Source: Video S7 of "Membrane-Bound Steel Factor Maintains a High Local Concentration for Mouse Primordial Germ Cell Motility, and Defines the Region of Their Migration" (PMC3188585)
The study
Primordial germ cells (PGCs), the embryonic precursors of the gametes, travel through the mouse embryo to the developing gonads (genital ridges). Steel factor, the ligand of the c-kit receptor on PGCs, is made in membrane-bound and soluble forms. The authors use mutants, cultured embryos and added recombinant protein to ask what each form does in PGC behaviour.

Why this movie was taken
It is the treated half of a pair; Video S6 is the slice without added factor. A wild-type E11.0 Stella-GFP embryo slice, from about the stage when PGCs reach the genital ridges, is cultured with 200 ng/ml soluble recombinant mouse Steel factor. Green is Stella-GFP, marking PGCs, over a grey image of the tissue. Single panel, confocal time-lapse; no structures or treatment are labelled in the frames. The printed clock runs from 0.00 to 11.55 h over 100 frames, about 7 min apart (the methods state 5 min for 6 h). Scale bar 100 µm.

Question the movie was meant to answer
How do PGCs in the slice behave over time, in position, movement and grouping, when soluble Steel factor is added?

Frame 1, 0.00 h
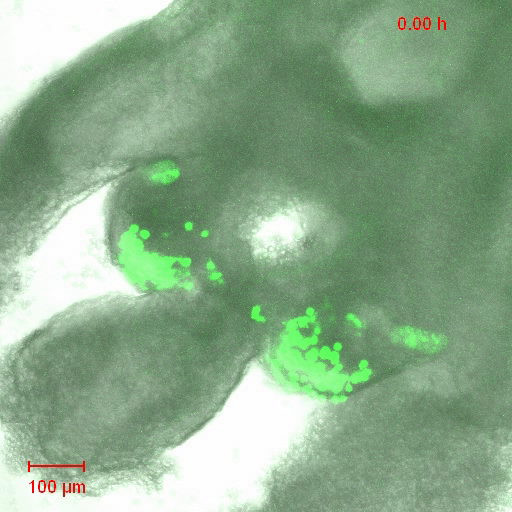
This is a slice through the trunk of an E11.0 embryo, in which PGCs are finishing their journey from the hindgut, through the dorsal mesentery and body wall, into the paired genital ridges. The bright central lumen is probably the dorsal aorta. The ridges bulge into the body cavity on either side of the midline, and the large lobe hanging between them is probably gut on its mesentery.

Stella-GFP shows that colonization is already well advanced. Each ridge holds a dense crescent of PGCs near its surface, packed so tightly in one that single cells merge, and looser in the other. A few single cells and small groups remain between the ridges or deeper in the tissue, so not every PGC has joined a cluster. The fainter, grainy patches lateral to both ridges do not resolve into round PGCs; their paired position suggests mesonephric duct or tubule epithelium, with off-target reporter signal or autofluorescence.

Somatic cells normally present Steel factor to c-kit on PGCs, supporting their survival and motility in other work. Flooding the slice with soluble ligand asks whether the extra signal makes PGCs move more, disperse or regroup, or overrides local cues holding them in the ridges. One frame cannot show motility or any response yet.

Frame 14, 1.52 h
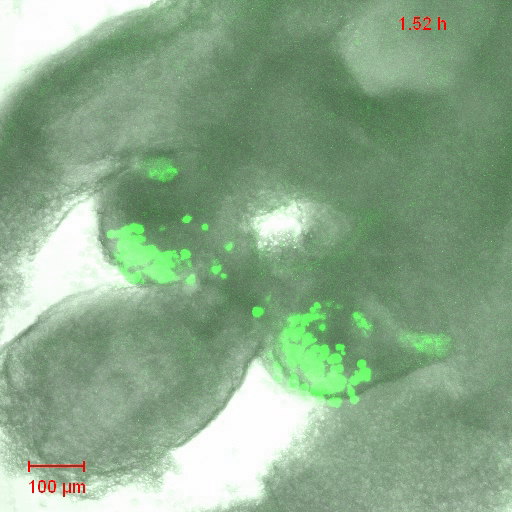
Within the first hour and a half, the PGCs are motile but mostly stay in the ridges, shuffling among neighbours rather than leaving. The packed cluster in one ridge loosens: single cells and gaps now show along its edges, and its lateral end spreads toward the coelomic surface. PGCs in the other ridge also rearrange, with new outlines and several cells at the surface. Some loosening may come from the slice relaxing or changing focus, since the ridges and aorta shift by up to about 10 µm too.

Between the ridges, one PGC separates from a small group and moves roughly 40 µm toward the aorta, away from the nearby ridge. Two isolated cells deeper in that ridge move little relative to the tissue, so motility is uneven. The midline group also comes apart: a small, dim body separates at about 0.9 h and shifts some 25–30 µm dorsally, leaving a rounded PGC behind. It may be a neighbour crawling off and out of focus, or a shed fragment.

Active c-kit signalling could support this movement without giving it direction, as uniform soluble ligand provides no gradient. That is a guess; PGCs at this stage also move without added factor, so the untreated slice is needed to attribute it.

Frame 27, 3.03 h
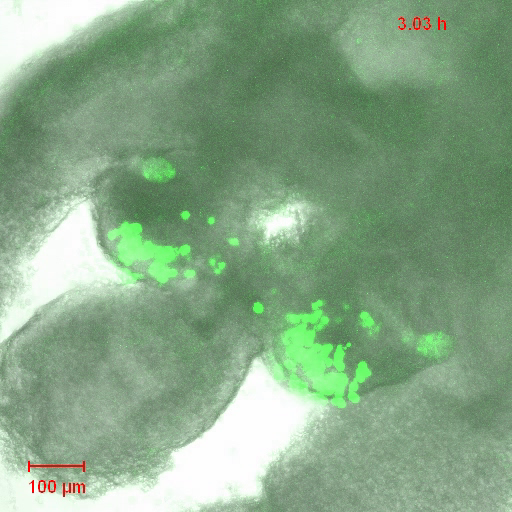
The PGCs keep moving locally, with no sign of coordinated departure from the ridges. In the second ridge, whose cluster was the looser one at the start, medial cells draw together until neighbours merge, while the lateral cells remain separate. Shifting adhesion and protrusion between neighbours could do this, although focus changes also alter how well single cells resolve. In the first ridge, the opposite happens: a gap opens along the ventral side of the packed cluster.

Outside the first ridge, two isolated PGCs creep roughly 10–15 µm toward the aorta, whereas the midline PGC barely moves relative to tissue, and the dim body above it fades almost from view. Next to the first ridge, a small pair stretches into a chain and then resolves into three bodies, by rearrangement, division or fragmentation.

At the second cluster's inner edge, one PGC turns irregular at about 2.0 h and breaks into several small bodies by 2.2 h, of which mainly specks remain outside the cluster. This looks like fragmentation of a dying cell, though part of it may have slipped out of plane.

Exposure to soluble Steel factor thus coexists with uneven, short-range motility; its contribution remains unknown without the control. The lateral patches now have rounder, oval profiles, fitting mesonephric duct or tubule cut in cross-section.

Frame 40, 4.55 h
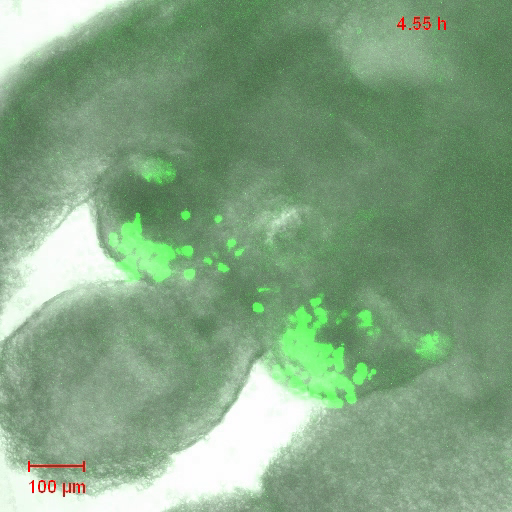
PGCs between the ridges now show the clearest active migration so far, while those inside remain largely in place. The trio beside the first ridge bunches up and then breaks apart: from about 3.7 h one cell stretches and travels roughly 40 µm toward the aorta, stopping near another PGC, while two stay behind. Its elongated, moving form makes rearrangement likelier than fragmentation for that cell.

At the midline, the rounded PGC body extends a dorsal process at about 3.5 h. By 4.1 h a small separate body lies above it, later flattening toward the opposite ridge, while the original stays put. A hidden neighbour may be crawling off, though a shed fragment or division is possible.

Stationary and moving PGCs thus share the same soluble ligand, so intrinsic state or local adhesion and matrix probably gates motility. Another PGC projects dorsally from the first ridge's cluster, without detaching. The aortic lumen dims, probably by narrowing or filling, so the surrounding tissue is changing too.

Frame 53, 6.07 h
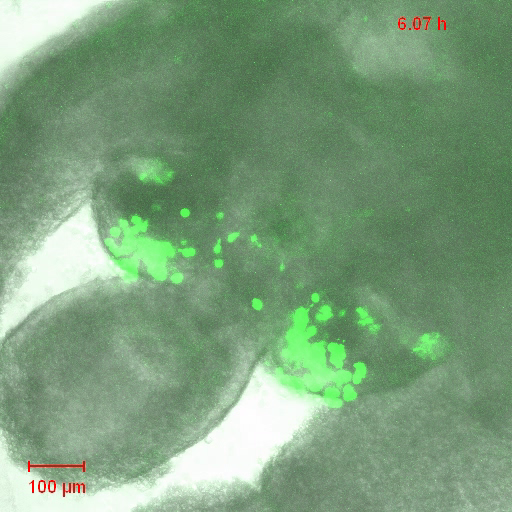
PGCs between the ridges keep migrating singly, several of them dorsally toward the aorta. The small midline body travels roughly 50 µm over this interval while its rounded neighbour stays put. Such sustained travel favours a crawling PGC over a shed fragment; its shrinking, dimming signal probably means it is leaving the focal plane, though degeneration is possible. Beside the first ridge, one of the paired PGCs moves about 30 µm toward the aorta, mostly before 5.4 h, while its partner barely shifts. One of the two cells left behind then advances a similar distance, chiefly after 5.4 h.

Not all movement is outward: a PGC at that ridge's medial edge creeps about 20 µm into contact with the cluster. The dorsally projecting PGC there rounds up without detaching, so protrusion alone does not free it, perhaps because neighbours hold it. Uniform ligand cannot explain these opposing paths; local cues or contact guidance probably steer them. The bright aortic lumen is lost from view, supporting collapse or filling.

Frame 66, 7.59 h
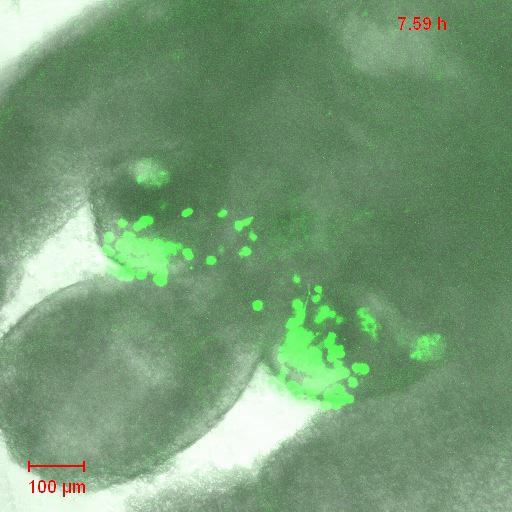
PGCs outside the ridges now approach one another and separate, as well as heading dorsally. The two dorsally crawling cells beside the first ridge converge and touch by about 6.9 h, overlap as one body, then form an elongated pair; the trailing cell has covered roughly 50 µm. Next to them, an irregular, two-lobed PGC body splits into two that move apart, probably by separation of overlapping cells, though division is possible. One PGC creeps back toward the first ridge, and another at the ridge's ventral margin moves about 30 µm into its cluster. In the opposite sense, a lobed clump of PGCs comes away from that cluster's dorsal edge at about 6.2 h and stays close by.

The small body that had migrated from the midline pauses, then after about 6.9 h heads nearly 40 µm toward the second ridge and brightens. If it is the same cell, this favours the earlier focal-plane explanation over degeneration. A thin strand joins the second ridge's cluster to a dorsal neighbour from about 6.1 h and becomes a free-ended process by about 7.2 h, so it may be a retraction fibre as well as an exploratory protrusion. That neighbour elongates and resolves into two rounded bodies between 6.4 and 6.8 h, possibly by division.

Soluble Steel factor therefore coexists with sustained motility but no shared direction; both clusters persist.

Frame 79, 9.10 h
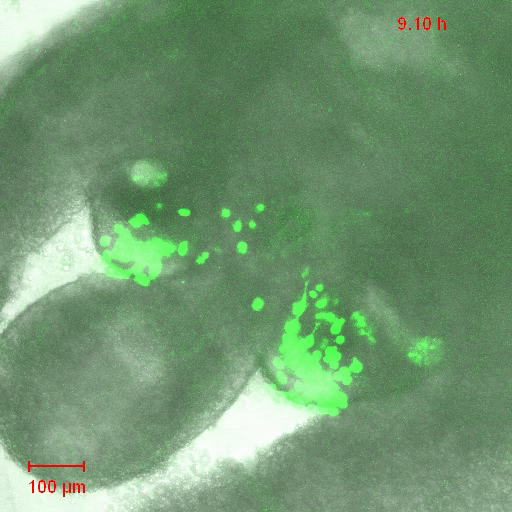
The second ridge's PGCs now reach out dorsally more vigorously, yet most stay attached to the cluster. The thin process seen earlier disappears by about 8.0 h. From about 8.6 h, the cluster's dorsal end stretches again, and by 9.1 h its new process meets the small body above it. Retraction and renewed extension favour active protrusion over a passive retraction fibre, though tethering to that body could also draw the process out. Another thin bridge forms within the ridge as gaps open between PGCs, suggesting that neighbours pull apart while keeping adhesive contact.

Beside the first ridge, the elongated pair separates by about 7.8 h: one PGC advances roughly 30 µm dorsally while its partner stays nearly put, so their contact was transient. A nearby PGC moves about 20 µm dorsally, while another creeps some 15 µm toward the ridge. The rounded midline PGC remains stationary. Ligand exposure still coexists with motility but no common route, and the ridges stay densely populated.

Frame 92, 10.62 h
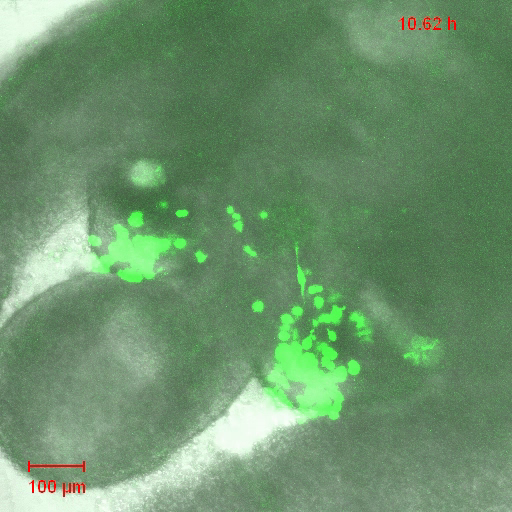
A PGC now frees itself from the second ridge's cluster and migrates dorsally, the clearest exit from a ridge so far. The cell behind the dorsal process thins its link to the cluster and separates by about 9.8 h, its body having advanced roughly 50 µm by 10.15 h. The body then pauses as a spindle, while its leading process lengthens by about 30 µm between 10.4 and 10.6 h. This process grows past the small body above it, weakening the tethering explanation. The sequence fits front-end protrusion with loss of rear adhesion, although the molecules involved cannot be seen. The PGCs left behind round up into separate cells instead of following.

At the first ridge, a medial PGC creeps back against the cluster and a lateral one shifts about 20 µm toward the coelomic surface. Between the ridges, one PGC elongates and moves some 15 µm toward the second ridge. Near the aorta, a small PGC fades from about 9.2 h and is lost by about 10.1 h while its neighbour stays bright, so it left the focal plane or died. The midline cell stays put. Soluble Steel factor therefore coexists with individual escape, not wholesale dispersal.

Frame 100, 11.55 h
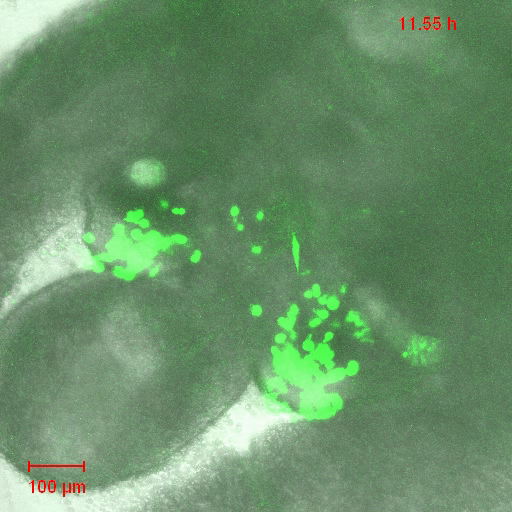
The PGC that left the second ridge keeps migrating dorsally, its body moving about 50 µm in under an hour. Its leading process extends until about 11.0 h, then shortens as the body advances and the rear draws in, consistent with cycles of protrusion and contraction. The small body beside it stays behind and remains dim, further evidence against tethering. A PGC at the ridge's medial edge reaches toward the departing rear around 11.0 h, then withdraws, so nothing follows it out. Other dorsal PGCs round up and regroup.

Between the ridges, a chain of three bodies becomes one larger rounded body and smaller remnants, probably by clumping or focus change. A nearby elongated PGC moves about 10 µm toward the second ridge and rounds up, while the midline cell barely moves.

After 11.5 h with soluble Steel factor, PGCs remain motile and mostly within the ridges, and both clusters are broader than at the start. In the untreated slice (Video S6), both clusters instead round up into compact balls, while isolated PGCs move at a similar pace. One slice of each can suggest, but not show, that added factor keeps ridge PGCs from compacting.

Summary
By E11.0, most PGCs in this slice have reached the genital ridges. Somatic Steel factor, acting through c-kit, is known from other work to support PGC survival and motility; here soluble factor is added to that endogenous supply. At 0 h, Stella-GFP marks a dense crescent of PGCs in each ridge, with a few stragglers between them. By 1.5–3 h, ridge PGCs loosen and regroup, and one at the second cluster's edge seems to fragment. From about 3.7 h, PGCs between the ridges crawl singly, several of them dorsally toward the probable aorta, whose bright lumen is lost by 6 h. The lumen is lost in the untreated slice too, so that is not an effect of the factor. At 7–8 h, some of these cells touch and part again. From 8.6 h, a PGC in the second ridge extends a process; it detaches by about 9.8 h and travels dorsally as a spindle until 11.55 h. The second cluster has also opened dorsally into separate cells and small groups. Near the midline, a rounded PGC stays almost in place after two smaller bodies leave its side (about 0.9 and 4 h). Both ridges remain densely populated.

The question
This movie answers partly. With soluble Steel factor, PGCs remain motile for 11.5 h, but unevenly and over short distances. Most stay in the ridges, while cells between them take differing routes, often dorsal and sometimes back toward a ridge (3.03–9.10 h). Groups form and break, and one PGC clearly leaves a cluster (9.10–11.55 h).

Compared with Video S6, grouping differs most. The untreated clusters round up into compact balls, their radius of gyration falling slightly (about 46 to 43 and 43 to 40 µm). Here it rises (about 42 to 48 and 53 to 70 µm), although stretching of the second ridge may contribute. Isolated PGCs that could be tracked move similarly in both, about 15 µm/h here and 13 µm/h untreated. Added factor may therefore oppose compaction rather than speed cells up, but there is one slice of each, and packed, saturated clusters hide movement inside the ridges.

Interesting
A PGC persists near the midline for 11.5 h. In other work, midline stragglers die by apoptosis [PMC3245308], so added ligand may keep this one alive. However, a rounded PGC in the mesentery also lasts through the untreated slice while its neighbours shrink or fragment. Confidence is high for persistence, low for rescue. Test: compare midline survival and cleaved caspase-3 with and without factor, and with c-kit blocked.

Neighbouring PGCs differ sharply in motility in the same medium. They may differ in c-kit level, cell-cycle state or local matrix, or ligand penetration may be uneven. Confidence is high for the difference, low for its cause. Test: track PGCs, then stain them for c-kit, phospho-ERK or phospho-AKT, and cycle markers.

Several PGCs, including the escaping spindle, head dorsally, away from the ridges. Soluble Kit ligand makes cultured PGCs elongate and polarize [PMC3245308], which could fit the spindle shape. But one untreated PGC also creeps some 45 µm toward the aorta, so the direction may come from an aortic or mesenchymal cue, contact guidance or tissue deformation. Confidence is moderate for the direction, low for a cue. Test: correct tracks with somatic landmarks, block CXCR4 or integrins, and image in depth.

